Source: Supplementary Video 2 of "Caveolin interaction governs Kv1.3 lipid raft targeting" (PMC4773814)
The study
The authors ask how the voltage-gated potassium channel Kv1.3 is placed in particular regions of the cell surface, and whether the membrane protein caveolin 1 (Cav1) plays a part. They compare HEK 293 cell lines with different Cav1 levels.

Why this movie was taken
It is the single particle tracking recording for HEK Cav1 cells, which overexpress Cav1; a companion movie shows HEK Cav- cells. Cells were filmed live by TIRF, which images near the coverslip, 24 h after transfection with Kv1.3LoopBAD (a YFP-Kv1.3 construct with an extracellular biotin acceptor sequence) and the biotin ligase BirA. Surface channels were tagged for 5 min with streptavidin Qdots (655 nm). Blue is probably the YFP channel signal and white spots probably Qdots; the colours are not stated. White arrowheads were added by the authors to point at some Qdots. Single panel, 271 frames; the paper gives 0.5 s temporal resolution for tracking, at 37 °C. No clock or scale bar.

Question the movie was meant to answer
How do tagged Kv1.3 channels move and distribute on the surface of cells with Cav1, individually or in groups?

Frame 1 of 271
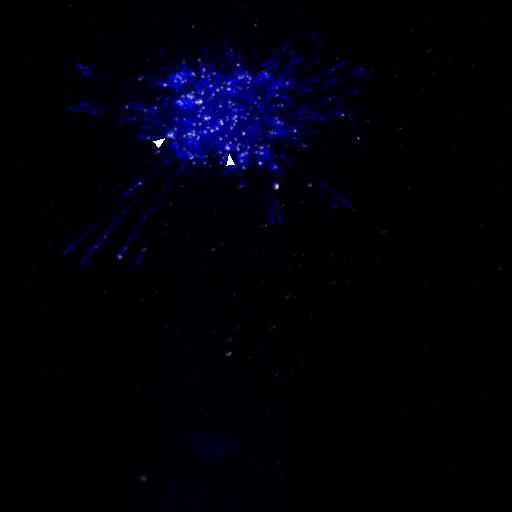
Kv1.3 is a tetrameric potassium channel that opens on depolarization and pulls the membrane back toward potassium's equilibrium potential, so where it sits decides which patch of membrane and which partners it serves. In these HEK cells, overexpressed Cav1 can oligomerize at the inner leaflet in cholesterol-rich membrane and, in other work, builds caveolae with cavins. The test is whether channels in such a membrane wander freely, stay confined or travel together. YFP reports the channel population near the coverslip, including any in vesicles or ER just beneath the membrane, whereas Qdots bind the biotinylated extracellular loop and so mark surface channels.

At the start, one strongly expressing cell holds Kv1.3 across its adherent underside, with YFP uneven and concentrated in patches. Channels also extend into long, straight processes, probably filopodia or retraction fibers, and a few Qdots lie along them. Most Qdots crowd the cell body, some single and others in close groups, including near both arrowheads. These groups could be channel clusters, though optical overlap or multivalent streptavidin bridging channels could also produce them. Sparse dim spots off the cell are probably Qdots stuck to the glass. One frame says nothing yet about mobility.

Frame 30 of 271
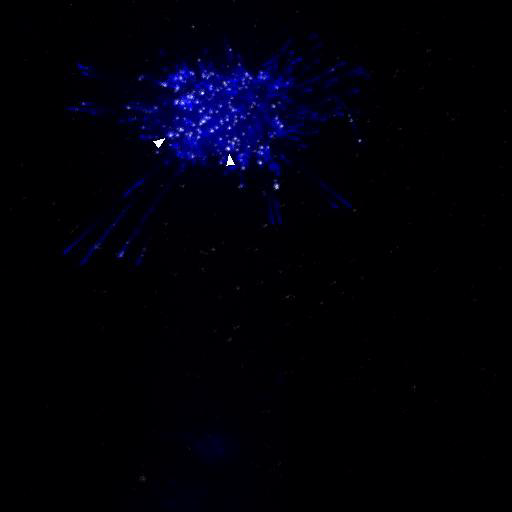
Many tagged Kv1.3 channels are held in place, while at least one moves along a process. Over about 15 s, if playback keeps the 0.5 s interval, the Qdots at both arrowheads stay within roughly a spot's width of where they began, and the bright spot just outside the cell body stays fixed without going dark, as expected of several Qdots together. In the central body, nearly two thirds of the Qdot positions are still occupied, against about one tenth by chance. A freely diffusing membrane protein at 0.1 µm²/s, within the range measured for potassium channels (PMC2810327), would wander a couple of micrometres, so confinement is likely, whether by Cav1-rich domains, cytoskeletal corrals, scaffolds, Qdot crosslinking or trapping under the cell.

Retention is not universal. On the second lower-left process, a single Qdot shifts about four spot widths toward the body, so that channel can move along the membrane. At the left arrowhead, two touching spots lie side by side and weaken. Off the cell, some Qdots persist while others come and go, probably by blinking. The YFP pattern does not visibly change.

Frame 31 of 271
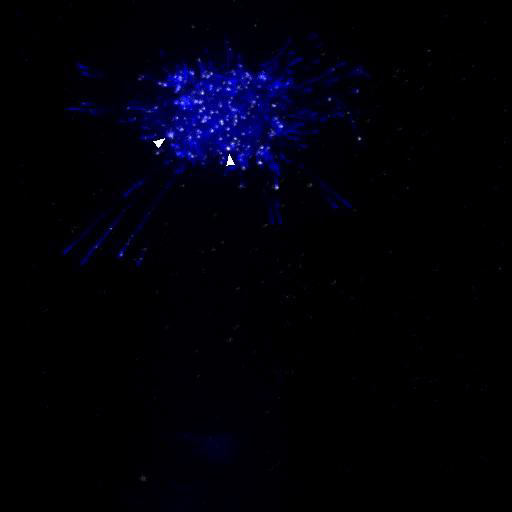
The tagged Kv1.3 channels show no clear relocation in this single step, about 0.5 s if playback keeps the recording interval. The Qdots at both arrowheads keep their positions, as do many recognizable spots in the cell body, which fits local confinement. The interval is a weak test, though: at 0.1 µm²/s, a free channel would typically move only about half a micrometre, little more than a blurred spot's width.

What does change is brightness. The Qdot signal at the left arrowhead dims at its centre and broadens with little overall loss, while the group just outside the body loses about two fifths of its signal and becomes more compact. Other spots appear or fade along the processes and off the cell. The YFP pattern also changes abruptly across the whole cell, so a refresh of the compressed image could explain much of this. Blinking may contribute, but the step is no evidence of channels arriving, leaving or being internalized.

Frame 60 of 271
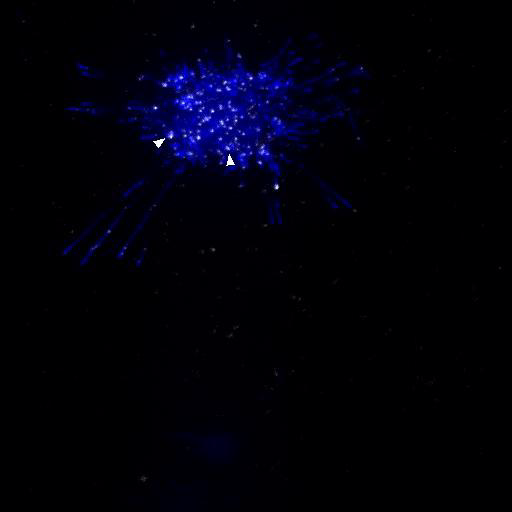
Kv1.3 at the marked sites remains retained for about 30 s in total if the 0.5 s interval holds, but the left arrowhead group rearranges and channels on processes keep moving. At that arrowhead the two touching spots change from side by side to one above the other within a few seconds, and the site brightens by roughly a third. Two confined channels may have turned as a pair, or different Qdots within the group may have lit up.

The bright spot just outside the body stays put but remains dim until near the end of the interval, then recovers, consistent with some Qdots in a group blinking. The Qdot at the lower arrowhead ends dimmer in place, and one on the left flank brightens with little displacement.

On the curved far-right process, a blinking Qdot moves several spot widths from near the tip toward the body and back, so it is mobile. On the second lower-left process, one Qdot returns toward the tip while a fainter one begins a slow, steady drift toward the body. These channels move singly, as expected for diffusion along a process, with some slow transport; crowding still hides small moves in the body.

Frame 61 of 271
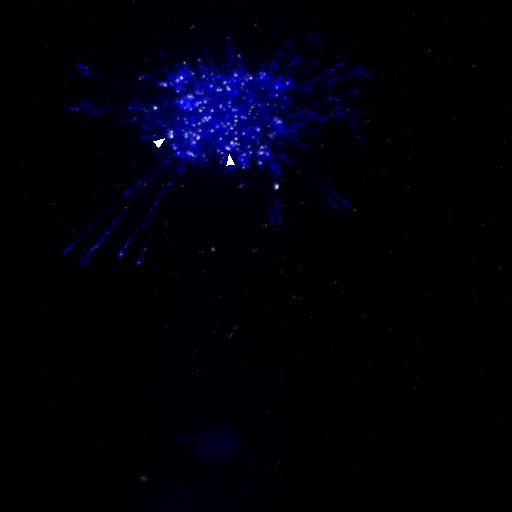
Kv1.3 channels show no clear relocation in this step, nominally 0.5 s, and remain held at the recognizable sites. Qdots persist at both arrowheads, on the left flank and just outside the lower right edge.

The two spots that already stood one above the other at the left arrowhead are now clearer, and the signal above the lower arrowhead is brighter with a close neighbour. These could be neighbouring tagged channels sharing a small domain, but one frame cannot distinguish that from a Qdot switching on or from channels bridged by streptavidin. A Qdot on a lower-left process fades, while a row of faint spots becomes clearer along the neighbouring one, too abruptly to read as channels arriving together.

Because many spots sharpen or vanish across the field at once, as they did at frame 31, video compression refresh may explain part of the change.

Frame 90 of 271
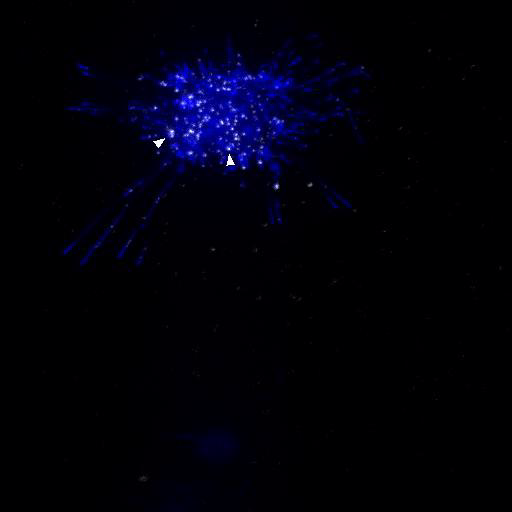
Kv1.3 stays confined at the marked sites, now for about 45 s in total if the 0.5 s interval holds, when a channel diffusing freely at 0.1 µm²/s would typically have strayed about 4 µm, yet single channels go on moving along the processes. Qdots persist at both arrowheads and just outside the lower right edge. The left arrowhead pair keeps its upright arrangement, just over a spot's width apart, consistent with neighbouring channels held together or bridged.

A little inside it, a group of Qdots brightens early in the interval and stays bright without any visible stream of spots joining it, so local rearrangement or blinking is likelier than long-range recruitment.

On the second lower-left process, a faint Qdot continues its slow, almost straight-line drift toward the body. A retrograde actin flow carrying the channel would look like this, as would movement of the process membrane itself. A brighter Qdot nearer the tip wanders inward along the same process. The Qdot between the short lower-right processes blinks on at one place, probably stuck to glass. Cav1's role remains untested without the Cav- cells.

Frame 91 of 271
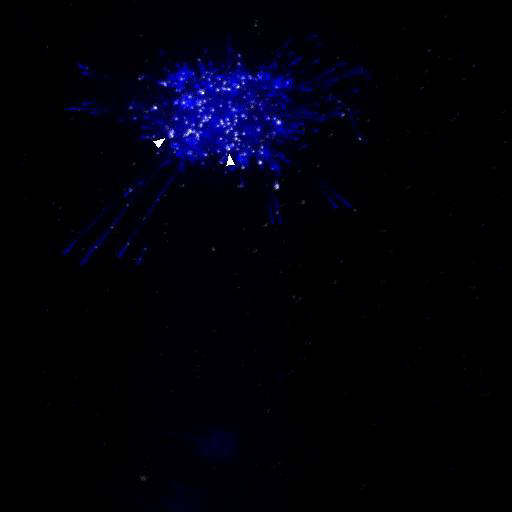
Kv1.3 stays held at the marked sites, with no clear relocation in this step, nominally 0.5 s. Qdots persist at both arrowheads and just outside the lower right edge. The group a little inside the left arrowhead now resolves into a short, curved chain of separate spots, so it is probably several tagged channels or small clusters close together rather than one dense aggregate. They may share a membrane domain or a cytoskeletal support, but the chain shows no common movement.

Qdots also brighten on the left flank and near the tip of the curved far-right process, while the one between the short lower-right processes disappears. As at frames 31 and 61, spots across the field sharpen or vanish together, and this 30-frame rhythm points strongly to compression refresh, so these changes are not evidence of channel arrival or loss.

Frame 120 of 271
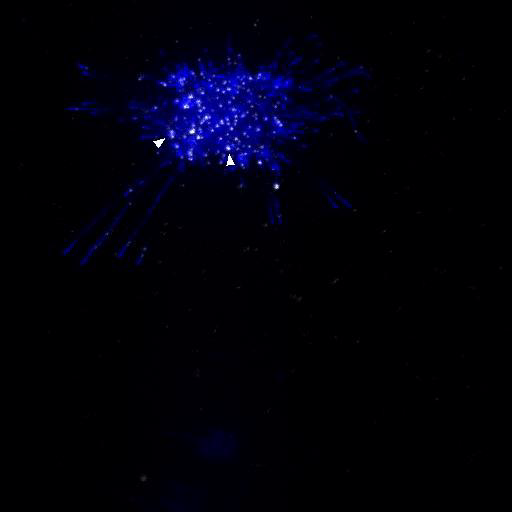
Kv1.3 keeps its hold at the marked sites, now for about 60 s in total if the 0.5 s interval holds, while single channels on the processes move further. On the curved far-right process, the Qdot that had stayed in the outer part begins shifting toward the body, two to three spot widths by the end. On the second lower-left process, the faint Qdot keeps its slow inward drift while the brighter one wanders back toward the tip. Opposite movements on one process cannot come from retraction of the whole process, so at least some of this is motion along the membrane. On the third process, two Qdots come together and are briefly inseparable, which one meeting cannot establish as binding.

Just inside the left arrowhead, the curved chain gives way over the first half of the interval to fewer, brighter spots that then stay in place. Nearby channels may have drawn together within a small domain, but Qdots switching on and off could look the same. The chain's loss argues against a rigid shared support.

Most central-body positions remain occupied, so the mobile channels coexist with many retained ones. Below the cell, a Qdot disappears and returns at one position, consistent with a blinking particle stuck to glass.

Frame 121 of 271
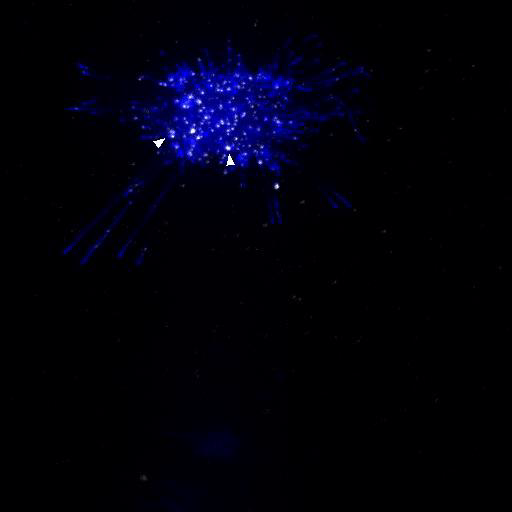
Kv1.3 remains held at the recognizable sites in this step, nominally 0.5 s, with Qdots persisting at both arrowheads and just outside the lower right edge. The upright pair at the left arrowhead stays separated through the refresh, so more than one tagged channel or small cluster probably remains there; bridging by streptavidin is possible.

Just inside that arrowhead, the bright spot and its close neighbour keep their places even though the whole image sharpens again on the 30-frame compression cycle. The compact arrangement that replaced the curved chain is therefore less likely to be blur, though Qdot switching could still explain it. Near the middle of the body, short rows of separate spots resolve again, so a fine pattern that seems to change between refreshes is weak evidence for mobile channels there.

The shaft of the third lower-left process loses about a quarter of its YFP, while its tip stays bright. The encoder updates YFP mainly at these refreshes, so the loss built up earlier and its true timing is blurred. Spots that appear beyond the left flank and below the lower arrowhead cannot be read as arrivals.

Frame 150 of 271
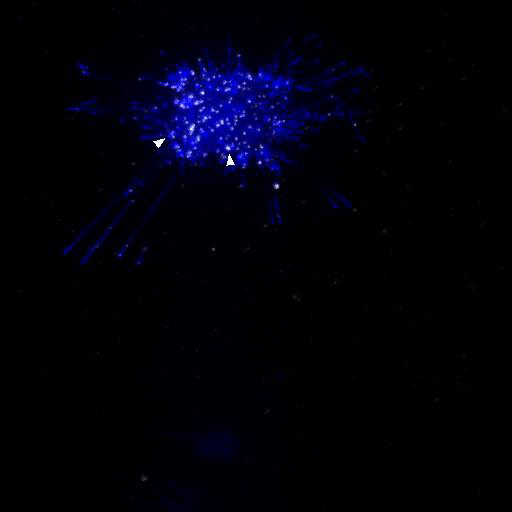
A tagged Kv1.3 channel travels inward along the curved far-right process. Its blinking Qdot advances a further two to three spot widths toward the body, staying on the YFP-labelled path, so channels on processes are not all confined. Slow one-dimensional diffusion or transport with retrograde actin flow could produce this. On the second lower-left process, the faint Qdot also keeps drifting inward.

Channels at the marked sites stay retained, now for about 75 s in total if the 0.5 s interval holds, when a free channel at 0.1 µm²/s would typically have strayed 5 to 6 µm. Qdots persist at the lower arrowhead and just outside the lower right edge, while the pair at the left arrowhead dims without leaving its place.

Just inside that arrowhead, the compact bright spot remains conspicuous for about half the interval, then gives way to a looser, elongated group in the same small area. Short-range movement within a confining domain or Qdot switching could explain it, and a fixed, crosslinked aggregate fits less well. A Qdot on the left flank flares briefly in place. I see no coordinated group movement.

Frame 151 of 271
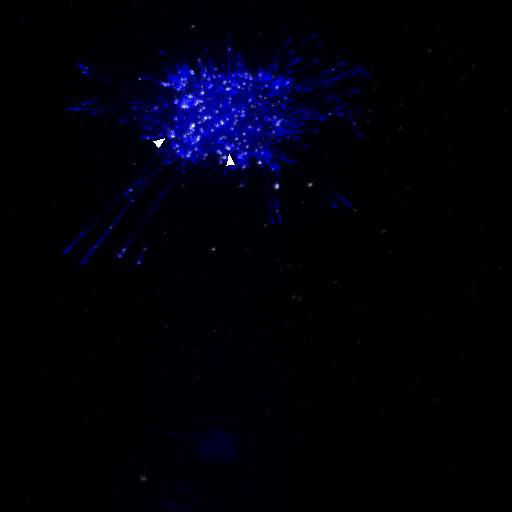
Kv1.3 shows no clear relocation in this step, nominally 0.5 s, and remains held at the recognizable sites. Qdots persist above the lower arrowhead and just outside the lower right edge, and the signal at the left arrowhead brightens again in place. Its dimming at frame 150 therefore did not mean the tagged channels had been internalized or lost; blinking or compression is likelier.

The elongated group just inside that arrowhead now resolves into a bright spot with separate neighbours below it. The loose arrangement thus survives the 30-frame image refresh, so it is more than blur, and the compact spot seen earlier has really given way, by movement of neighbouring channels or by a change in which Qdots are lit.

A Qdot appears above the cell where no YFP-labelled membrane is visible, and another reappears between the two sets of lower right processes. The second has lit up at this same position before, so it is probably a blinking particle stuck to glass rather than a channel leaving the cell.

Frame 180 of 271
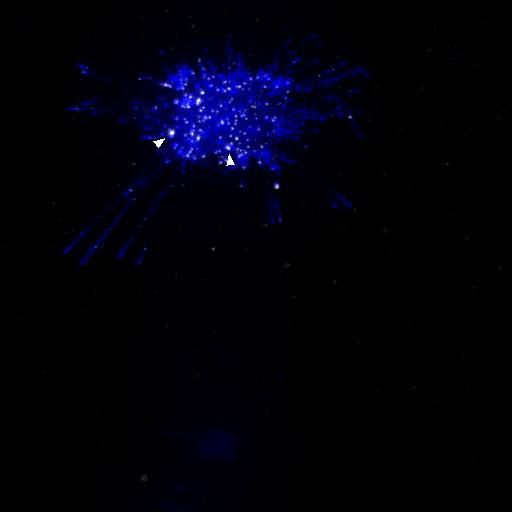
The Kv1.3 group at the left arrowhead becomes brighter and tighter. Its two upright spots are clearly separate early in the interval, then merge into a compact signal, and the site gains roughly half again of its earlier brightness, while the bright spot just outside the lower right edge does not brighten. No outside spot can be traced joining it. Two confined channels may have come closer, or another Qdot may have lit up between them; long-range recruitment is not shown.

At the marked sites channels have now been retained for about 90 s in total if the 0.5 s interval holds, when a free channel at 0.1 µm²/s would typically have strayed about 6 µm. On the curved far-right process, however, the Qdot keeps moving toward the body, with a brief backward step, so its channel is neither fixed nor carried perfectly steadily. The faint Qdot on the second lower-left process nears the end of its slow inward drift and dims.

Beside the upper left group, a row of spots condenses into one bright, elongated signal. The Qdot between the lower right processes vanishes, returns at the same position and vanishes again, as expected for a particle on glass.

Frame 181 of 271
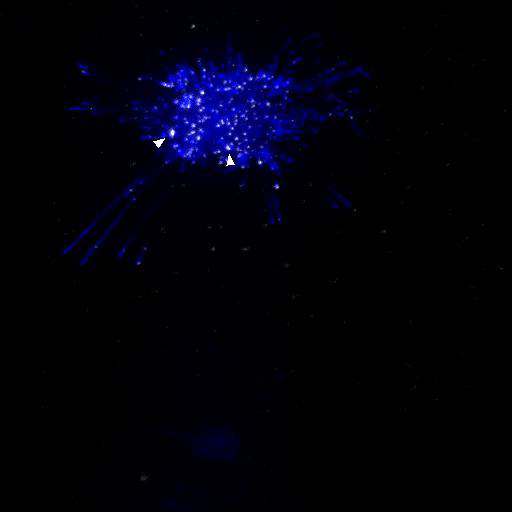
Kv1.3 remains held at the recognizable sites, with no clear relocation in this step, nominally 0.5 s. Qdots persist at both arrowheads and just outside the lower right edge. The bright signal at the left arrowhead is now slightly elongated rather than round, which fits at least two tagged channels or small clusters still sharing the site, bridged or not.

The group in the upper left of the body dims and breaks into finer spots, while Qdots brighten at the lower right edge and at the tip of a short lower-left process. These Qdot changes coincide with the 30-frame compression refresh and cannot be read as channels arriving, dispersing or being internalized.

YFP along the shaft of the third lower-left process falls again, to less than half its brightness a minute and a half earlier at its best, while its tip stays put, so this is not simple retraction. At the same refresh YFP rises along the outermost process, so the loss is not general dimming. The third shaft may be thinning or lifting from the glass; the refresh blurs when it happened, but does not explain opposite changes in neighbours.

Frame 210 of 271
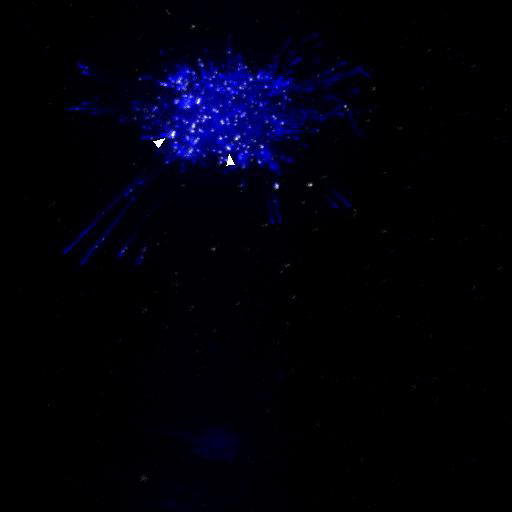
The tagged Kv1.3 channel on the curved far-right process makes its largest inward advance so far, about four spot widths, and now lies in the part of the process nearer the body. It moves alone and stays on the YFP-labelled path. Its overall inward course suggests transport, but one fluctuating track cannot exclude diffusion along the process.

At the marked sites Kv1.3 stays held, now for about 105 s in total if the 0.5 s interval holds, when a free channel at 0.1 µm²/s would typically have strayed 6 to 7 µm. Qdots persist above the lower arrowhead and just outside the lower right edge. At the left arrowhead, the signal remains bright overall while its shape fluctuates and ends along a tilted axis, as expected if several confined Qdots blink or shift slightly within the site. Beside the upper left group, the bright, elongated spot stays conspicuous and in place.

The Qdot between the lower right processes returns early at its old position and remains for most of the interval, further supporting a particle stuck to glass. Its immobility is a caution: a fixed Qdot does not by itself prove a confined channel. I see no group travelling together.

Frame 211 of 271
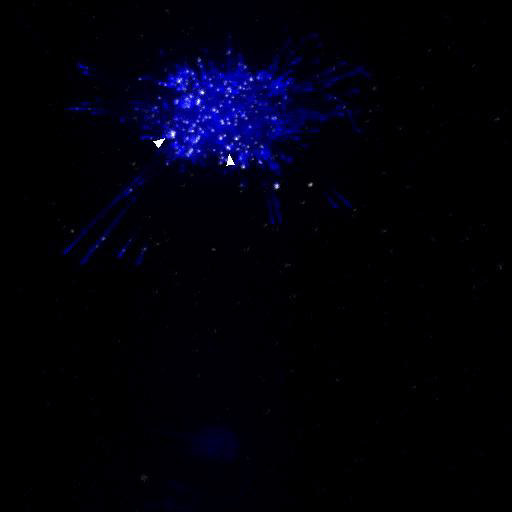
Kv1.3 shows no clear relocation in this step, nominally 0.5 s, and stays held at the recognizable sites. Qdots persist above the lower arrowhead and just outside the lower right edge. At the left arrowhead, the tilted signal becomes a bright, rounder spot with a fainter shoulder, so the tilt at frame 210 was probably partly blur and is poor evidence for movement within the site.

The bright spot beside the upper left group survives the 30-frame compression refresh in place, so it is a real, confined Qdot signal rather than an artefact. A second spot brightens just above it, and the travelling Qdot on the far-right process fades. These changes coincide with the refresh, so they cannot be read as channels arriving or being internalized.

Most of the shaft of the third lower-left process has now lost its YFP, leaving a bright remnant at the tip, while the two processes beyond it remain continuous. The channels' membrane there has probably thinned, broken or lifted out of the evanescent field; a simple pull-back would have moved the tip.

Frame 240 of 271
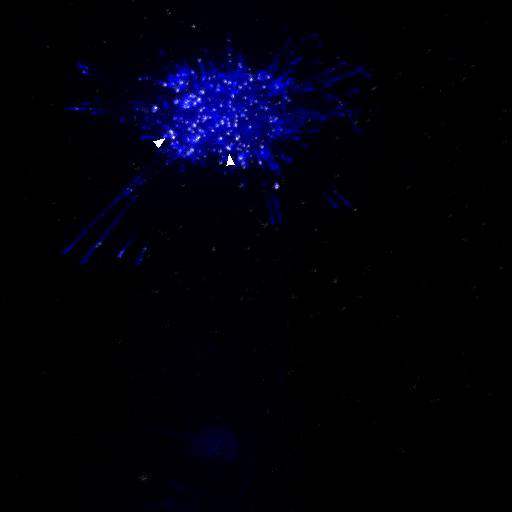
The Kv1.3 group at the left arrowhead loosens without leaving its site. Its merged signal gradually opens into two spots, well over a spot's width apart by the end, and tilted relative to their earlier upright axis. The opening is gradual over many frames, so channels or small clusters probably separate within the site, though blinking changes which are visible. The site is now about 120 s old if the 0.5 s interval holds, when a free channel at 0.1 µm²/s would typically have strayed about 7 µm.

On the second lower-left process, a Qdot moves toward the tip and joins a stationary Qdot there, so movement along the processes is not only inward. On the far-right process, the inward-moving Qdot slows and then lingers near the base of the curve.

On the left flank, a Qdot occupied since early in the movie brightens again at its old position, so it was not newly delivered. The bright spot beside the upper left group dims and spreads while its neighbours stay clustered, so that group persists as its members change. Qdots also remain above the lower arrowhead and just outside the lower right edge.

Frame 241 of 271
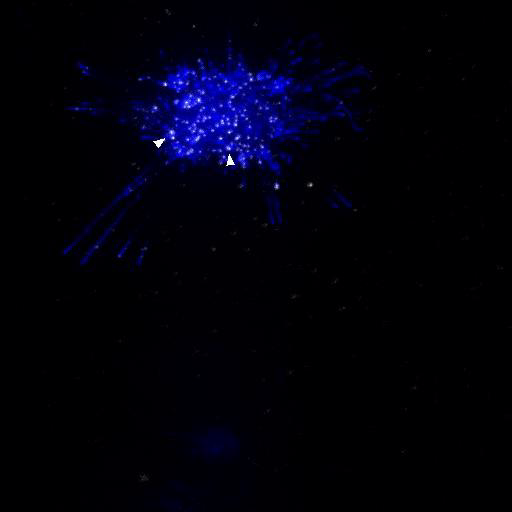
Kv1.3 shows no clear relocation in this step, nominally 0.5 s, and stays held at the recognizable sites, with Qdots persisting above the lower arrowhead and just outside the lower right edge. At the left arrowhead, the looser pair from frame 240 remains two separate spots through the 30-frame compression refresh. It is therefore more likely to be real, with at least two tagged channels or small clusters sharing the site, whether a membrane domain, an anchor or streptavidin bridges hold them there.

The Qdot on the left flank dims but keeps its place, and the upper left group stays clustered while its members change in relative brightness, so neither shows channels dispersing or being internalized.

The Qdot between the lower right processes, absent at frame 240, is bright again at its old position, as expected for a blinking particle on glass. A process at far right looks more continuous, but that coincides with the refresh and is not evidence of growth.

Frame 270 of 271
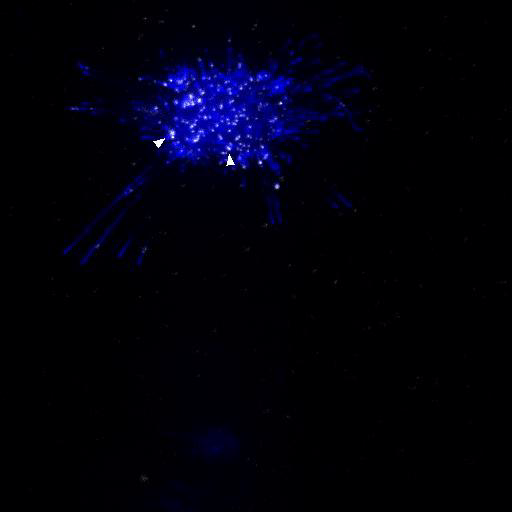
Kv1.3 at the marked sites is retained to nearly the end of the recording, about 135 s in total if the 0.5 s interval holds, when a free channel at 0.1 µm²/s would typically have strayed about 7 µm. Qdots persist above the lower arrowhead and just outside the lower right edge. At the left arrowhead, the separated pair draws somewhat closer again and the site reaches its brightest level, about twice that at the start, without any traceable spot joining it. More Qdots lit within the site, or short-range gathering of nearby channels, could explain this.

The upper left group also brightens by about half in place, while the left-flank Qdot brightens and dims at its position. On the far-right process, the Qdot that came in from near the tip now hovers near the base of the curve instead of advancing.

Across the movie, two behaviours coexist: many channels of the cell body stay local, singly or in small groups that rearrange within their sites, while single channels on the processes wander or drift over many spot widths. I saw no group travel far as a unit. Whether Cav1 causes the retention cannot be read from this cell alone.

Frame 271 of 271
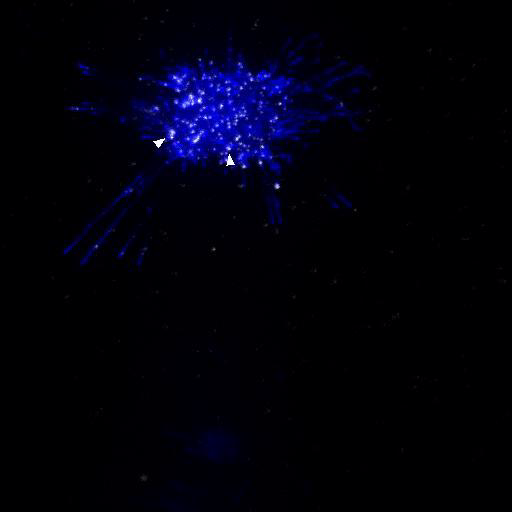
Kv1.3 shows no clear relocation in this last step, nominally 0.5 s, and the recording ends with channels still held at the recognizable sites. Qdots persist above the lower arrowhead and just outside the lower right edge. At the left arrowhead, the bright group survives the 30-frame compression refresh with a fainter tail below it, so several tagged channels or bridged clusters probably still share that site.

Just inside that arrowhead, the group resolves into a short, tilted streak with separate neighbours, and the upper left group sharpens in place. Both groups therefore last to the end, with members whose arrangement has changed during the movie.

A Qdot that lights up below the cell, away from YFP-labelled membrane, returns to a position it has occupied repeatedly, as expected for a blinking particle on glass. Only a small patch of YFP reappears along the third lower-left process, in this refreshed frame alone, so most of its shaft remains lost and its recovery is not shown.

